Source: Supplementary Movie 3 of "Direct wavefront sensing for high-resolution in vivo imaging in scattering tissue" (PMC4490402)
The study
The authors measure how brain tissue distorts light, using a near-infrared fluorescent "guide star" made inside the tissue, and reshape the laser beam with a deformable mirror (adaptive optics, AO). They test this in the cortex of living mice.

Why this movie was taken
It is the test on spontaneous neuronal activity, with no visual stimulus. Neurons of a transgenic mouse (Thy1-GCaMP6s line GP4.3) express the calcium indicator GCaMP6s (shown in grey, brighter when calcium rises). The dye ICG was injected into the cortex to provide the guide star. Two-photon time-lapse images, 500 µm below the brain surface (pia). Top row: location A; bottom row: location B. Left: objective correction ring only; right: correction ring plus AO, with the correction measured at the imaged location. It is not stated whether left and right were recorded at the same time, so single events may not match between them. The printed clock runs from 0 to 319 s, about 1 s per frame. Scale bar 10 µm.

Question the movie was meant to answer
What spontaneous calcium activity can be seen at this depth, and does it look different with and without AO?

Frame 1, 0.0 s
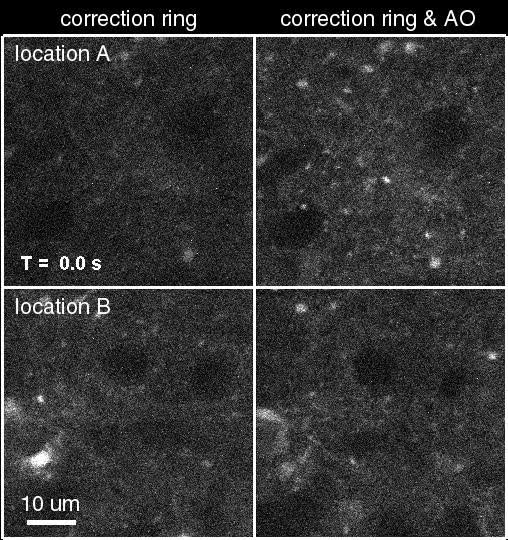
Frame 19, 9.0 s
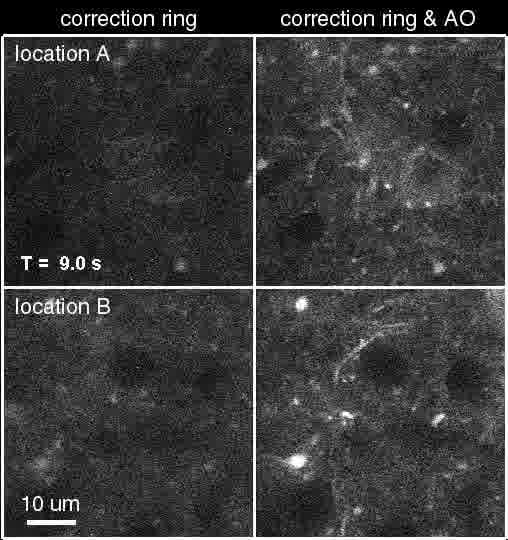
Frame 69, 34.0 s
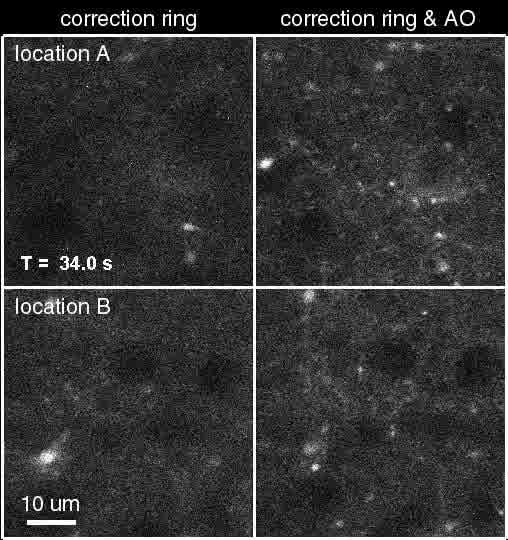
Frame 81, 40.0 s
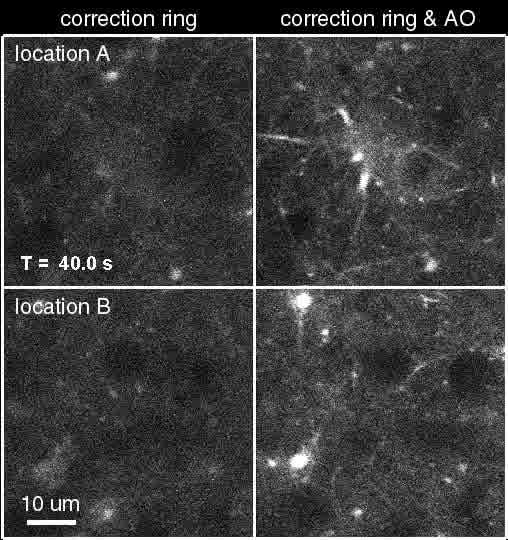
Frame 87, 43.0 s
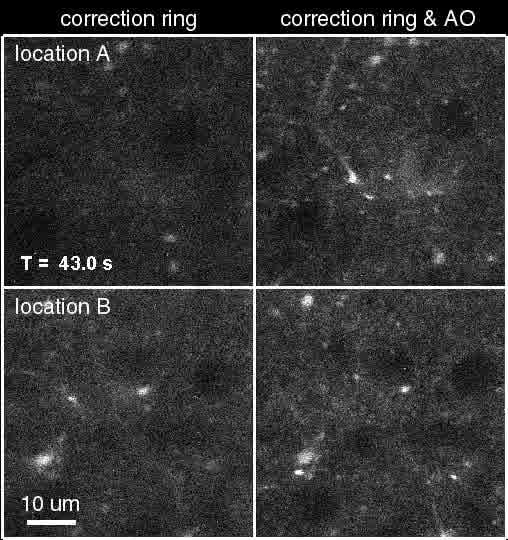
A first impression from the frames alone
The 'spontaneous' activity may follow an 80 s sequence of eight 10 s slots, repeated four times. The 10 s rhythm is already noted, but folding the logged events at 80 s suggests that structures also return in the same slot. B's spot flares at 11, 91, 171 and 251-252 s, and also at 21, 101 and 261 s. A's converging group fires near 8, 89, 167-168 and 249 s; near 27, 108, 187 and 269 s; and near 68, 147, 228 and 308 s. It has no clear burst near 18, 98 or 178 s, and only a weak one at 256 s. A's soma without AO is bright at 29, 109 (haze), 191 and 274 s, and at 50, 133 and 212 s. With AO it is bright at 83, 162-164 and 244 s. The recording length (0-319 s at 1 frame per second) is four times 80 s. Visual cortex experiments often present a set of eight drifting-grating directions, so this pattern would fit tuned responses to a timed sequence, contrary to the 'no stimulus' description. It would also explain why views that are probably separate recordings sometimes match at the same clock time. Caution: I chose 80 s after looking, many events do not fit, and with many events some coincidences are expected.

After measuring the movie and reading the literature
"Spontaneous" brain movie follows an 80-second clock
A movie published as showing spontaneous brain activity carries an exact 10-second rhythm in all four of its views, arranged in 80-second blocks like the visual-grating program used in the paper's other movies, so part of that activity was probably driven by what the mouse saw, although no stimulus record exists to prove it.

No stimulus log and no screen-off recording exist, so what follows about cause is inference. What is measured concerns one movie: two locations, each with two views.

Movie 3 is presented as spontaneous activity in ICG-injected mouse cortex. The first reader suspected an 80 s visual sequence. The clock is real; eight-direction tuning is not shown.

After motion correction, the pattern of activity in 4 of 4 views resembles itself at multiples of 10.02 s, with 6-20 % of image patches locked against 0.1 % by chance. Structures keep different phases: B's spot starts 29 of 46 flares in the second after a 10 s mark, A's converging neurites peak later in each 10 s. OFF and ON responses to 5 s black and 5 s grating would do this; a shutter would not.

Shuffling slot order leaves an 80 s excess in 4 of 4 views, though a stricter per-pixel test holds in only 2 of 4. Views without and with AO, apparently recorded separately, match at the same slot in 2 of 2 locations (z 4.4-4.5) and at no other shift. Eight slots beat every control cycle from 3 to 11, although some weaker controls also reach p<0.05.

The match sits in the first slot at B and the first two at A; nothing measurable remains elsewhere. This is informative: Movies 4-5, cut to four repeats and degraded to the same 10 s strength, still show slots 2-7 clearly. Of the named structures, A's curled neurite returns after the first grating in 3 of 4 blocks of each view, only one view being an independent test. B's spot is silent at 6 of 6 later block starts but flares after 36 of 56 other marks; its overall slot test is p 0.06. Movies 4-5 lack the early response at block start too; Movie 6 shows this weakly. I infer that each block started after a pause with no grating just ended.

The paper gives the same schedule, and Movie 3 lasts four cycles at the implied 2 frames per second. Figure 3 shows comparable onset and offset traces under known gratings. The passages read mention 'heightened spontaneous activity' with ICG, never the screen state.

I put 92 % on the grating program having run and driven part of this activity, and about 80 % on the 80 s component being a block-start or first-grating effect. The biology is ordinary; the consequence is that this movie is probably not a clean record of spontaneous activity.

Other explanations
1. Eight-direction tuned responses (first reader's version) as the main 80 s signal. For: right protocol and period; curled neurite recurs in one slot in 3 of 4 blocks of both views. Against: without slots 0-1 nothing is left (0 of 6 tests). Positive control, a check: Movies 4-5 cut to four repeats, with noise added until the 10 s signal was as weak as in Movie 3, still passed the same test in all runs (z about 5 to 10). White noise does not copy Movie 3's motion or ICG-raised activity, so weak tuning stays possible. A first-direction preference also cannot be told from a block-start effect. 15-20 %.
2. Acquisition artefact (80 s files, shutter, light leak, codec). Against: phases differ between structures, signals sit on neurites, the header varies by 0.16 grey levels, no consistent brightness or position jump at 80/160/240 s. For: dark nuclei show weak 10 s modulation in 5 of 5 regions (p 0.0002-0.018) and one (A no AO) an 80 s effect (p 0.007); out-of-focus light would do this but a small leak is not excluded. 4 %.
3. Non-visual timed cue, or motion. Motion locked to 10 s in 1 of 4 views (p 0.013) and to 80 s in 0 of 4. 3 %.
4. Truly spontaneous rhythm: exact 10.02 s period in four views, shared by separate recordings. <1 %.
5. Chance from hand-picked events: likely for most single structures named by the first reader; does not explain the population result.

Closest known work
Nearest: PMC4490402 (the source, opened): same lab protocol, ON- and OFF-type traces in Figure 3 and Movies 4-6; differs in that Movie 3 is called spontaneous and no periodicity is mentioned in the passages read.
PMC5519560 (opened, passages): neuropil in mouse V1 follows gratings more reliably than somata, partly with GCaMP6s; same as here, where neurites and haze are locked and A's soma is sparse; differs in layer 2/3, known stimulus, no ICG.
PMC7092962 (opened, passages): grating responses grow from layer 2 to layer 4; differs in not treating ICG or offset responses.
PMC9072422 (search opening only): ON/OFF domains in mouse V1, so sites with opposite preference are ordinary.
A search for a corrigendum found none. Left as new: only the reading that this one ICG movie is stimulus-locked.

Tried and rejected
Direction tuning per structure: converging group p 0.84, B spot slots 1-7 p 0.90. Same-orientation neighbouring slots more alike than other neighbours: no clear effect in Movie 3 (0.017/0.012, 0.041/0.038, 0.030/0.024, 0.016/0.025); larger in Movies 4-5, not Movie 6 AO off. A-no-AO converging region ON by slot p 0.06. Best cycle in A-no-AO alone was 12 slots (8.0) against 8 slots (7.6). Leave-one-repeat-out z 0.4-2.7, all positive but weak. Unregistered analysis blurred the effect; a first registration clipped at 10 px was replaced. Motion, light leak, codec and block jumps tested as causes. Only odd file frames were available, so latency below 1 s was not measured.

